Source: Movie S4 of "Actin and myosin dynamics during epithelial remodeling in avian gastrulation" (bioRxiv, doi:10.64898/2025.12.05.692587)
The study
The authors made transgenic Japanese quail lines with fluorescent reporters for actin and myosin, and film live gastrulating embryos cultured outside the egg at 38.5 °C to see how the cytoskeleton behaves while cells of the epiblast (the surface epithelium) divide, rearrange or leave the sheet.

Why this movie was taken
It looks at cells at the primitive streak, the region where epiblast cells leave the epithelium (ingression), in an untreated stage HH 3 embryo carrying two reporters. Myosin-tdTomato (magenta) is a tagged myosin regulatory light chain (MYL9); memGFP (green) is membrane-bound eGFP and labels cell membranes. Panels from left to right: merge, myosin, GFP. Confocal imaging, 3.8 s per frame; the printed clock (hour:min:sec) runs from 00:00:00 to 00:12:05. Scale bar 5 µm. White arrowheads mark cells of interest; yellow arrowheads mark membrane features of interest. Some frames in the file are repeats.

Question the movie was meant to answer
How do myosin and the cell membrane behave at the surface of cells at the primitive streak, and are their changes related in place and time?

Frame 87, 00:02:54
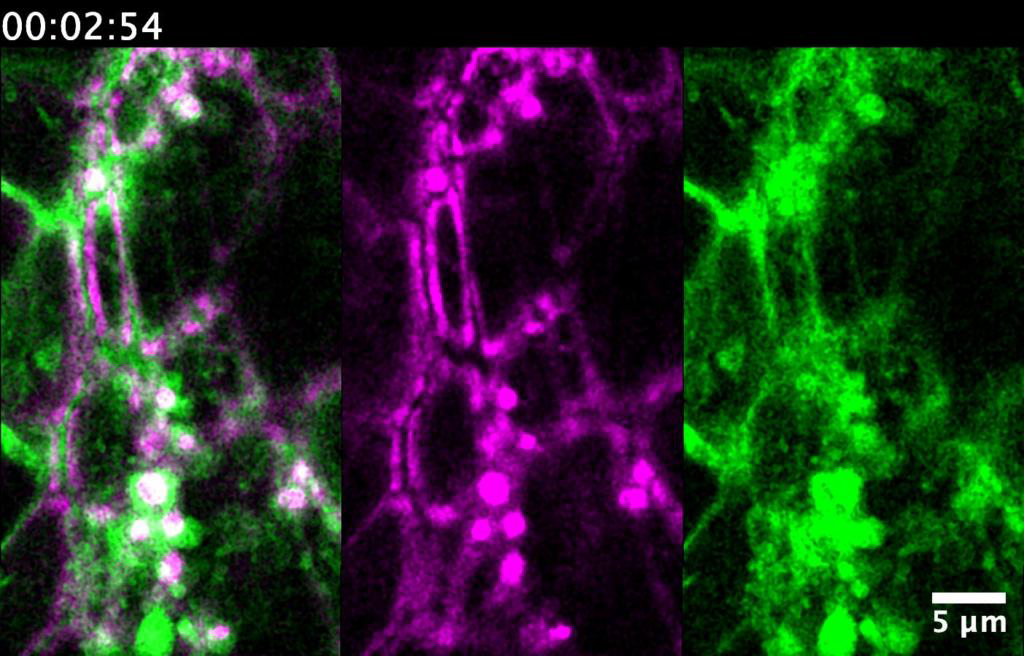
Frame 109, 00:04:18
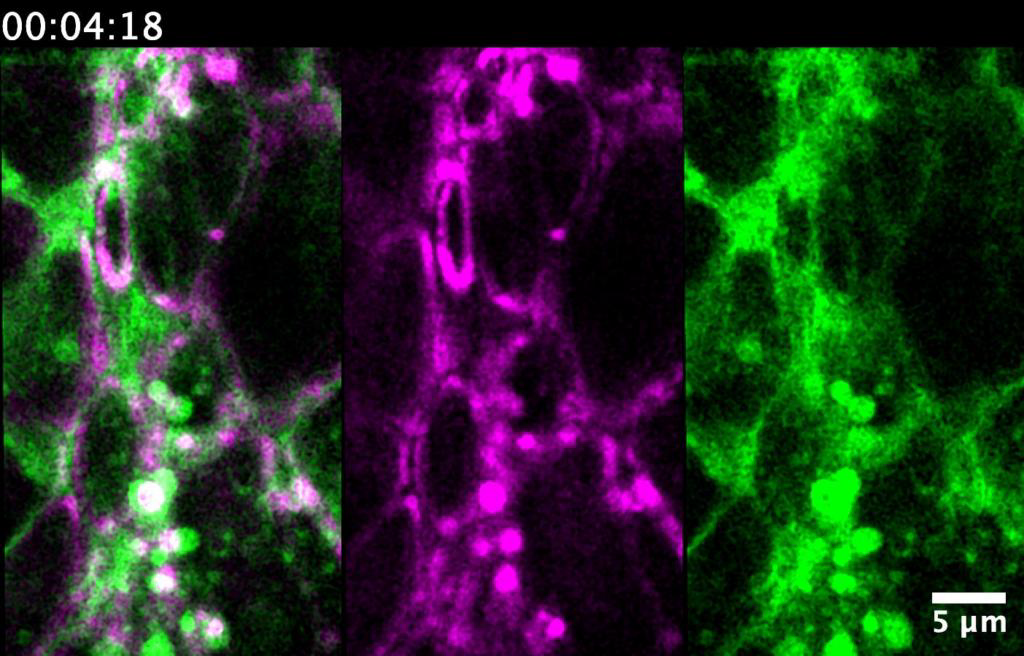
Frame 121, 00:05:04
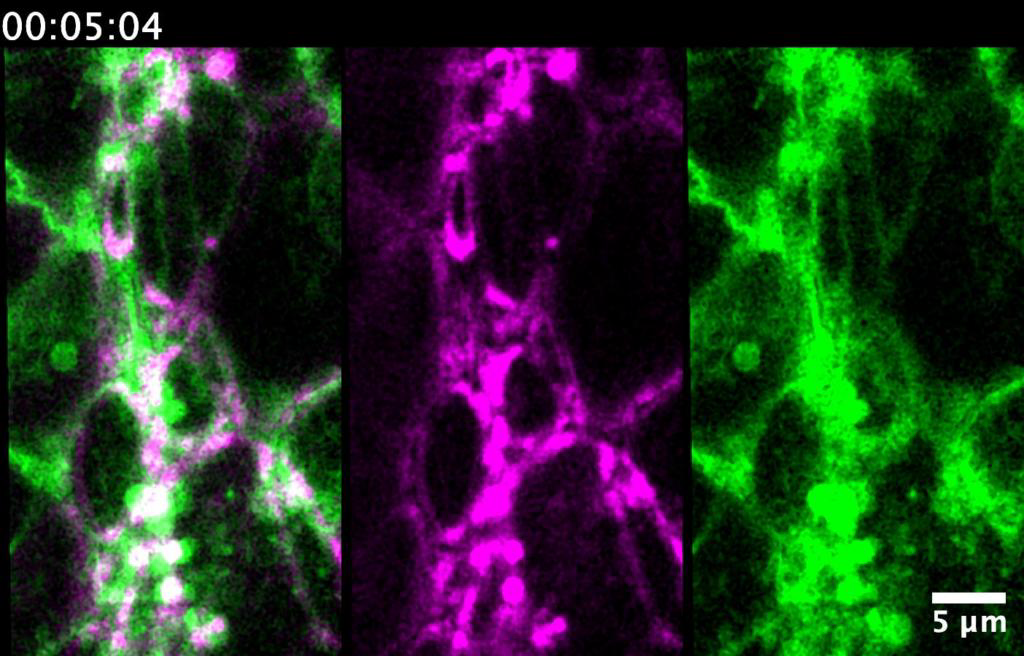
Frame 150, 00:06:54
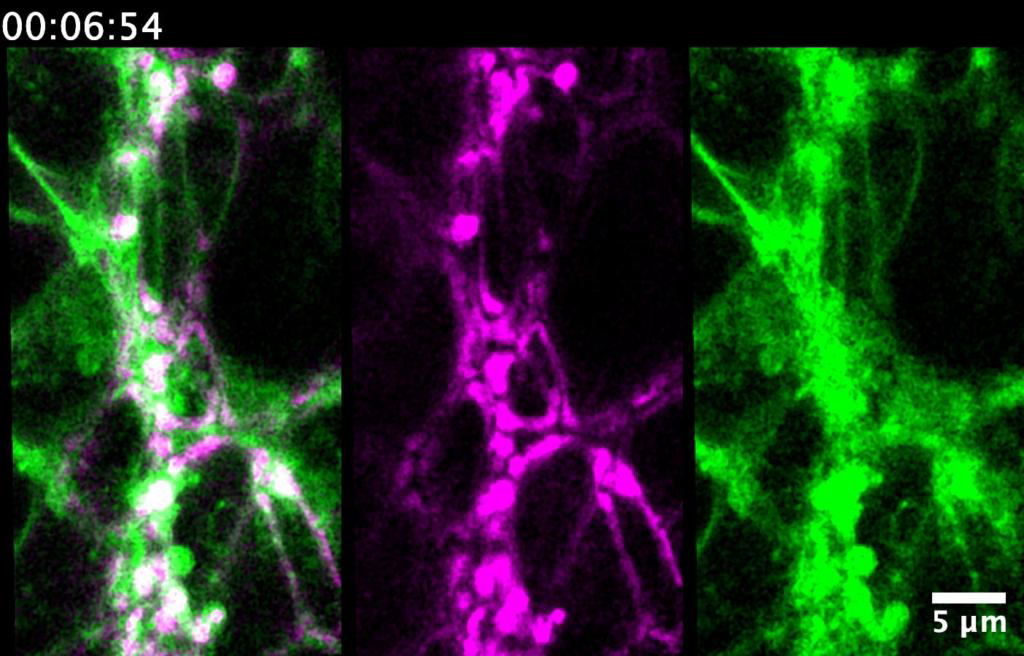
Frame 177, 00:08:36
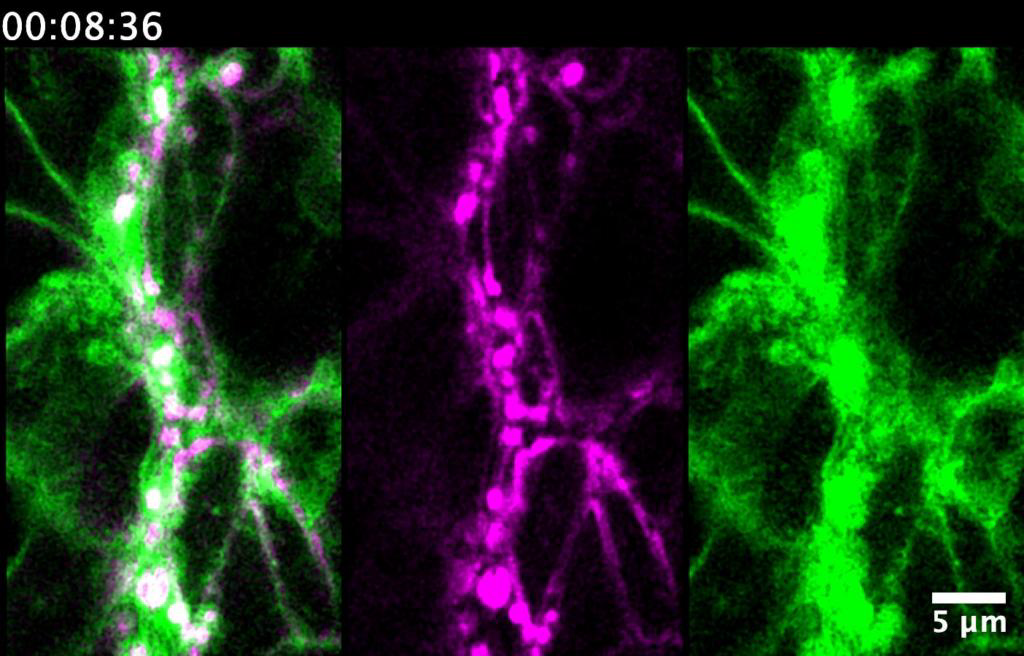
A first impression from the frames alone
The seam behind the closing tip is rich in membrane but almost free of myosin. Frames: before retreat, long paired cables line this path; after the tip passes, memGFP fills the path and resolves into fine parallel strands with little myosin. A cable on the left flank outlasts the passing tip briefly, then fades by about 04:56. Inference: if each neighbour owned a stable belt, two apposed belts should remain in the new contact. Their absence suggests that the closing cell owned most of the myosin, that neighbours dismantle their belts once they meet, or that the tip sweeps myosin along. The strands could be folded lateral membrane, tethers or a nascent low-tension junction.

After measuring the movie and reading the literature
Closing cells leave short-lived myosin-poor, membrane-filled gaps
As a cell shrinks out of the quail embryo's surface, one end of its bright myosin ring can pull back and leave a gap, a few micrometres wide, that is poor in myosin and fills with membrane; in the one gap that could be followed to closure, the myosin borders on its two sides first dimmed on one side, then came together and brightened.

What cannot be settled comes first: this movie has no junction marker, no z-stack and no mosaic myosin, so neither which cell owns each myosin border nor when a new junction forms can be tested.

When epiblast cells leave the surface at the quail primitive streak, each tightens a myosin ring around its apex. The first reader saw the lower end of one ring leave a path rich in membrane and nearly free of myosin, and argued that neighbours lack, or take down, their belts.

The dark path is real. The tip retreats at about 2.4 µm/min. Below it myosin falls to 19 display units, the level of a neighbour's apex, between borders of 135 and 212, while memGFP is about twice that over the left apex. A second cell in the same embryo does the same: dark below the tip at first, a round membrane outline at frame 60, then a dense membrane field. The upper end of the first ring does not. So 2 of 3 ring ends measured show it.

The path is at first a gap, not a finished seam. In the main gap the borders are 5.0 µm apart at frame 106 and 1.2 µm at frame 150, and in frames 150–195 their peaks are 169–245 at rows 300–315. The apposed pair the reader missed does appear, mostly after the reader's window. It is not a rule: the second gap shows no clear pair, S5 shows none, and in the main gap the right border has fallen to 80–84 by frames 220–232.

The reader's idea of neighbours losing myosin keeps some support. The left border dims in both gaps, from 163 to 77 and from 255 to about 82. In the main gap this precedes contact rather than following it, and recovery is clear only there. A shift in height could produce the dimming. A membrane line between ring and left cable argues against the closing cell owning everything, on that side only.

In S5, one cell with an actin reporter, bleb-like material again fills the space behind a ring. Myosin there is about halved, not absent.

The authors have reported this: gaps behind constricting cells, blebbing that coincides with them, and cortex thickening in neighbours afterwards, citing this movie. Their yellow arrowheads point at both gaps, and Figure 3C shows a similar wedge. Supplementary Figures 2 and 3 add nothing on it. Myosin-poor new contacts are known in flies. Left over are a few numbers and a possible one-sided dimming, from two cells in one embryo.

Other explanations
(1) Neighbours take down their belts. Partly supported: the left border dims in 2 of 2 S4 gaps (163 to 77; 255 to about 82). 'Once they meet' fails in the one gap that can be timed: dimming comes while borders are 3.6 µm or more apart, and after meeting they brighten. A fall out of focus could also cause the dimming. About 35% that real myosin loss occurs. (2) Closing cell owned most of the myosin: contradicted on the left of the main ring by a separate cable with membrane between; the right side is not resolved. About 10%. (3) Tip sweeps myosin along: tip brightens, but transfer was not measured; cannot tell. (4) Focus or height artefact: flanks and tip stay sharp beside the dark middle, so unlikely for the whole gap (about 8%), more likely for the dimming (about 40%). (5) Strands are lateral membranes or tethers: coherence rises to 0.51, and they join the membrane above; likely in f116–130, identity untested.

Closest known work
Nearest: source preprint 10.64898/2025.12.05.692587 (opened): same movie, gaps, blebbing, later cortex thickening. Left as new: numbers for 2 gaps, the one-sided dimming, the strands. PMC4775222 (opened at search terms): new interfaces in fly axis elongation are myosin-depleted; different event (T1), no gap or blebs described in the passages read. PMC10171865 (opened at search terms): mouse streak ingression by ratchet-like constriction; no gap in the passages read. PMC9209458 (opened): Pak3 and junction contraction; my terms matched only the reference list, so it was not assessed. PMC5653239: title and abstract only; neuronal delamination with actomyosin abscission.

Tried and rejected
Repeated frames: outside the window. Bleaching: gradual and panel-wide, cannot give a dip and recovery, but could deepen a one-way loss slightly. Panel misregistration: left margins agree to 0–3 px, small against a 45–75 px gap. Texture persistence: not informative, dark control 0.68 at lag 1. Upper ring end: negative. S5 borders: left stays 130–168 at rows 575–590 through f83, then 100 at f86 and only 49–84 peaks near the gap at f90–98, with no convergence and brightening. S6: LifeAct saturated and myosin fading overall. S9: 1 min/frame, too coarse to assign belts.

